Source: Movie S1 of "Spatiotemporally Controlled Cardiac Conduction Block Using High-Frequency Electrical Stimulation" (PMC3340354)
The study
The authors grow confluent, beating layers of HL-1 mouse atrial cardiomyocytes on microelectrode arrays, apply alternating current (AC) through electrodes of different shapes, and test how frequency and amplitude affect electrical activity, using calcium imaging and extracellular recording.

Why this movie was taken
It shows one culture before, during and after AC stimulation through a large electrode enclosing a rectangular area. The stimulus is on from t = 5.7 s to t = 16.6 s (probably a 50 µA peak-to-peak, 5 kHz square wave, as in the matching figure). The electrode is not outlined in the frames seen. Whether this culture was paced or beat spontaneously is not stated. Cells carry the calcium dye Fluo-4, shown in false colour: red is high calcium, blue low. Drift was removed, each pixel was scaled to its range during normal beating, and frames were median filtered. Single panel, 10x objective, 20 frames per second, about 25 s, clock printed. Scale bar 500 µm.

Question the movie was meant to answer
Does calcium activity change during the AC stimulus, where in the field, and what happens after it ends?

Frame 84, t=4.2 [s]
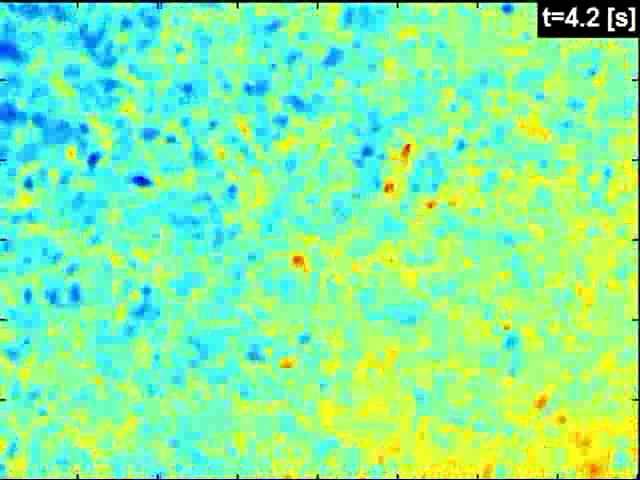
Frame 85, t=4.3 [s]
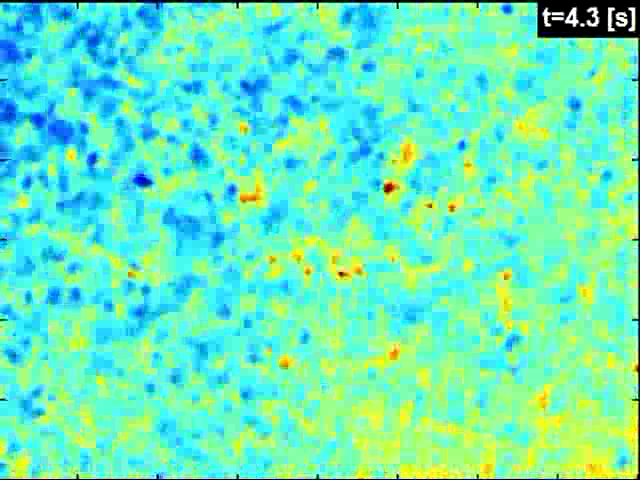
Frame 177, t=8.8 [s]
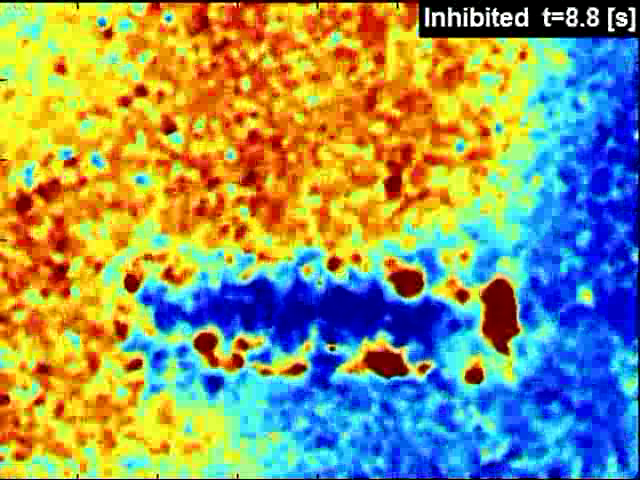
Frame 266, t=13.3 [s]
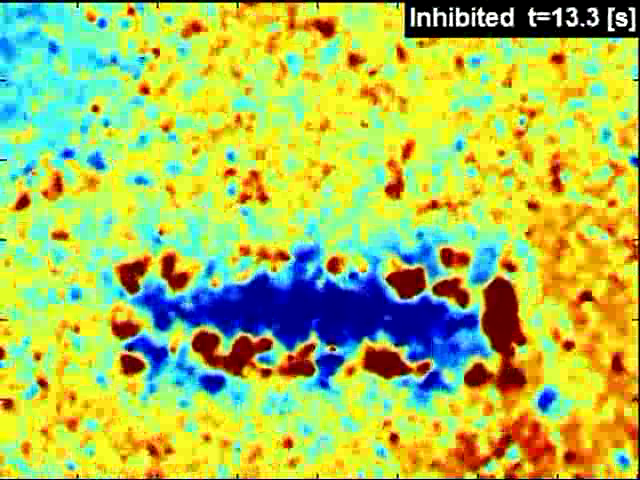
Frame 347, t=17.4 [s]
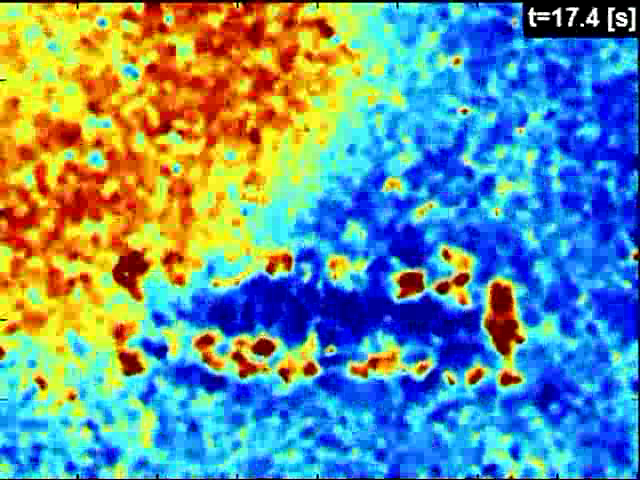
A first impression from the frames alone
The silenced interior sinks below its beating minimum, which argues against strong sustained depolarisation there. Seen: after the onset beat, interior calcium falls over about 2 s to below the lowest level reached during beating and stays there with no transient. Border cells go the opposite way. Established: sustained strong depolarisation tends to raise calcium through L-type window current and reduced or reversed sodium-calcium exchange; quiescence lets diastolic calcium decline. Inference: the interior behaves like resting, unexcited tissue, which favours either mild depolarisation or excitable cells isolated by a blocked border. My earlier summary, which called partly depolarised membranes probable throughout, should be weakened for the interior. No spontaneous beat arises inside, so an isolated but excitable interior would also need weak or suppressed automaticity.

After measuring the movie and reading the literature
Fenced-off heart cells rest and lose calcium
In one culture, when an alternating current makes the ring of heart cells over an electrode unexcitable, the cells inside the ring stop beating and their calcium signal sinks below its normal between-beat level, as the paper itself plots and explains.

Two things the claim needs could not be tested: interior voltage, and the response to a stimulus delivered inside the rectangle during AC. The mechanism is therefore inferred, from one culture and one AC episode.

What is seen is clear. Cells over the rectangular electrode load with calcium, while the cells it encloses go silent and drain. After a premature beat at onset (frame 113), interior signal decays with a time constant of 0.75-0.98 s, passes its lowest beating trough after about 1.2 s, and stays low. All 58 interior patches average below their own pre-stimulus minimum. Across 16 outside waves, none of 928 patch-waves exceeds half a normal beat, and two exceed 0.3. On the first wave after release, 52 of 58 do exceed half. Residual ripple is 2% of normal overall and 10% in unclipped pixels. Most core pixels are at the colour floor, because the range was deliberately set to normal beating, so depth is understated. The "Inhibited" label also outlasts the block by several frames.

The fall is a continuation of a beat's decay, deepest far from the metal, and troughs rebuild over several beats. That fits resting tissue no longer topped up every 0.6 s. The authors' model of strong block keeps calcium near 0.2 against 0.07 µM at rest (Fig S5), the opposite of the interior. The reader's main inference, that strong sustained depolarisation inside is unlikely, is supported. An excitable area isolated by a blocked ring is the best account (about 82%).

Some measurements cut the other way. Low calcium cannot exclude mild depolarisation: in Fig S3 the cell fires once, then sits slightly above rest with resting calcium. Interior calcium also sags further at release, even 28-45 px from the border (0.091 to 0.032, against 0.105 to 0.083 one beat earlier), and Fig 1E bar e shows a small fall too. I first put this down to blurred border light; that is now weaker, although choosing unclipped pixels exaggerates the sag.

None of this makes the finding new. The paper says the wave is prevented from reaching the inner region and that calcium in this "protected region" was significantly reduced, "reflecting the quiescent state". Fig 1D plots the fall beside the elevated electrode trace, and Fig 1E quantifies it over nine cultures as "rest". The reader rebuilt the authors' own explanation from the frames. It corrects an earlier stage-one summary, not the literature.

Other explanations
1. Mild interior depolarisation as the main cause of silence: about 0.12; as a minor addition to isolation it is more likely and compatible. For: Fig 1E bar e, a small fall after rest (about 0.2). In unclipped pixels 28-45 px from the border, calcium goes 0.091 to 0.032 at release, against 0.105 to 0.083 at a similar beat phase one beat earlier; nearest the border 0.130 to 0.047, against 0.109 to 0.102. This goes against my earlier view that blurred border light alone explains the sag. Against: pixels were chosen for being high at frames 311-317, which exaggerates their later fall. In Fig S3 mild depolarisation leaves sodium channels about 80% available, so in that model it would not by itself make cells inexcitable.
2. Strong sustained depolarisation with low calcium: about 0.04. Against: Fig S5 and the raised border calcium. The model is a human atrial single cell at 1 kHz, not HL-1 at 5 kHz.
3. Processing artefact: about 0.02. Linear detrending adds only a tilt of 0.013 of the dip per second. Fig 1D shows the fall as dF/F. Clipping alters apparent depth only. A small motion or focus offset in silent cells is not excluded.

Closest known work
- PMC3340354, the source paper (opened): same drop, same electrode, same explanation. Left as new: only time constants, patch counts, the clipping estimate, the late label and the release sag by distance; none changes the conclusion.
- PMC3835437, Weinberg 2013 (opened, passages only): model theory of high-frequency block including depolarisation block; no protected interior and no calcium measurement in the passages read.
- Other search results were seen as titles and abstract openings only, not opened, for example PMC5024162; none shown describes a protected interior with falling calcium.

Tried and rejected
- Interior beats during AC: 0 of 928 patch-waves above half a beat. Only times around outside waves were searched in that test. A free search found a largest 2-frame local rise of 0.22 in 9-px patches, against a typical 0.52 for a beat; clipping limits both.
- Separate AC capture of interior and ring at onset: unresolvable at 20 fps (frame 112).
- Late recovery of the interior: rejected; 52 of 58 patches respond to the first wave. Six do not reach half amplitude.
- Border blur as sole cause of the release sag: weakened, since the sag persists 28-45 px away, but pixel selection prevents a firm conclusion.
- Low calcium as evidence against mild depolarisation: rejected, because Fig S3 has both.

